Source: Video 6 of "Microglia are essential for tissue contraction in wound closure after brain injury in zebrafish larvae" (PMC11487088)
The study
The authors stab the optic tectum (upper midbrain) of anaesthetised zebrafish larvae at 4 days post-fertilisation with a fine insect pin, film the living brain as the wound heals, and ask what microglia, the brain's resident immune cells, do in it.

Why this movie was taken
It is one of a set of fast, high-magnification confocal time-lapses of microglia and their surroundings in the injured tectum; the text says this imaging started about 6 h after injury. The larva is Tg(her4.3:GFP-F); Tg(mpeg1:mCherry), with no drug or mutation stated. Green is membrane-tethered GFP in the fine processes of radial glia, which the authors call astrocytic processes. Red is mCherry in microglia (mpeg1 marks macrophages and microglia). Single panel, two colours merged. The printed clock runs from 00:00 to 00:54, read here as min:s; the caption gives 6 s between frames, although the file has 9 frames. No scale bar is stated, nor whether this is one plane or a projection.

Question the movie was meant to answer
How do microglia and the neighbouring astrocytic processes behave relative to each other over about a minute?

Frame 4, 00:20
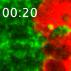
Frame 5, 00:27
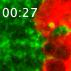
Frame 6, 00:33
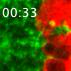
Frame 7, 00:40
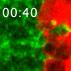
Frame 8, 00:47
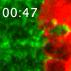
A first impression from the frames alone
One glial process is drawn into a strand after a brief microglial touch, while the meshwork around it holds still. Seen: at 00:20 the lobe's lower corner overlaps a GFP-rich bead with mCherry. From 00:27 the lobe recedes and the bead becomes a lengthening, nearly straight strand. Its tip travels with the corner and its base stays at the node. Inference: the lobe grips one process through a local adhesion and pulls within seconds of contact. The selectivity is the striking part, since neighbouring processes against the same margin are not visibly drawn out. That suggests discrete adhesion sites rather than uniform stickiness. Growth of the process, or its tilting into the plane, remains possible.

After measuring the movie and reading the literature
Immune cell tugs one glial strand: already published
In one filmed event, a brain immune cell withdrawing its edge is followed by a small glial fibre that lengthens by about a micrometre while the nearby mesh barely moves, and the authors already show and name this same event in their Figure 5A.

First, what could not be tested: this clip has no depth series, no cut of this strand and no myosin block, and it offers only one followable strand. Cause and selectivity therefore stay open.

What is seen holds up. A GFP bead under the lower corner of one microglial lobe overlaps the mCherry edge most closely at 00:20, then moves up and right as the lobe withdraws. It travels 5.7 px by frame 8, its base 0.4 px, and the distance between them grows from 8.3 to 13.2 px. Stepwise tracking agrees. The strand is almost absent in red, and the surround shifts only about 1 px, so bleed-through and drift are unlikely. Two corrections: the bead was already beside the edge at 00:00, and the meshwork creeps slightly.

The likeliest cause is that the retreating microglia pulls an attached process, at about 72%. Self-extension, or uncovering of an existing process, remain possible. Of four other movies opened, only V10 shows something similar, and weakly: most of its bead movement is shared with neighbouring knots, leaving about 0.9 µm, nearly all in the step when the red tip withdraws. The bead does not return afterwards, so imaging alone does not show elastic tension. In the paper, laser cuts of other contacts give microglial recoil in 6 of 6 cases, much reduced with blebbistatin.

Selective adhesion is not established. The neighbours that hold still sit about 5 px from the edge, so they are not touching controls. A dim GFP peak elsewhere on the same edge shifts with it from x=33 to 38, and a lower-margin patch moves about 2 px. These lean against 'only one process', though optical overlap could explain them.

The event is not new. Figure 5A shows the same cell and strand, marked as an adhesion event and outlined. The text names sensing, adhesion and traction and counts 54 events in 43 microglia from three animals; the review reply says the rest of the meshwork appears static. The nearest other paper opened, PMC5964317, reports elongation of neuronal spines at microglial contacts.

One caution: Figure 5A labels its panels 40 s apart, whereas by eye they look about one movie frame apart, 6.7 s on the clock. The match is not unique, but speeds and 'within seconds' should not be taken from this clip.

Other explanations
1. The process extends by itself toward the microglia (contact-induced protrusion, as in PMC5964317): about 13%. For: strand-like shape, no recoil test on this strand. Against: a discrete bead moves, in step with the retreating edge.
2. Uncovering of a process already there, or its tilting into the plane, as the lobe withdraws: about 12%. For: no z data, the lobe covered the later tip position and its mCherry thins. Against: one bead is followed continuously.
3. Drift: about 1%. Base 0.4 px, surround about 1 px.
4. Bleed-through: about 2%. The strand is bright in green and nearly absent in red.
Selective, discrete adhesion (the first reader's addition) versus uniform stickiness: cannot tell, 1 followable strand. The neighbours that hold still lie about 5 px off the edge, so they are not touching controls, and a second dim GFP signal on the edge moves with it. Low-NCC blocks at the margin also match shifted positions, (+5,-3) NCC 0.61 and (+6,-2) NCC 0.77.

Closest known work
Nearest: PMC11487088 (source, opened): identical event, same traction reading. What is left as new is only the suggestion of discrete adhesion sites, which this clip does not establish.
PMC5964317 (opened, passages): microglial contact induces spine-head filopodia toward the microglial process (13 of 31 contacted spines, 0.4-3.1 µm), spine stretching in 2 of 31, tension offered as one mechanism. Same: local elongation at a microglial contact. Differs: neurons, slices, no injury.
PMC4585148 (abstract only): cultured microglia exert traction forces.
PMC5007295 (abstract only): contact-induced dendritic filopodia in cortex.

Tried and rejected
My earlier V10 estimate (about 12 px by frame 5, relative to a far landmark) was withdrawn: against the neighbouring knots the bead is not displaced in the pull direction by that much by frame 5, and the net by frame 8 is about 7-8 px. Between frames 1 and 3 the V10 bead moves slightly the other way relative to the knots.
Kymograph: the green tip moves out late, but is coarse at 9 frames. Peak tracking of 15 green features: others moved 0.4-3.8 px, some with identity switches; the 6.9 px one is the inclusion inside the microglia. Single-step matching of near-margin neighbours gave wrong jumps and was replaced by stepwise tracking, in which a lower-margin patch at (43,45) also moved about (+2,-1) px. Fig 5A panels could not be assigned to unique frames.

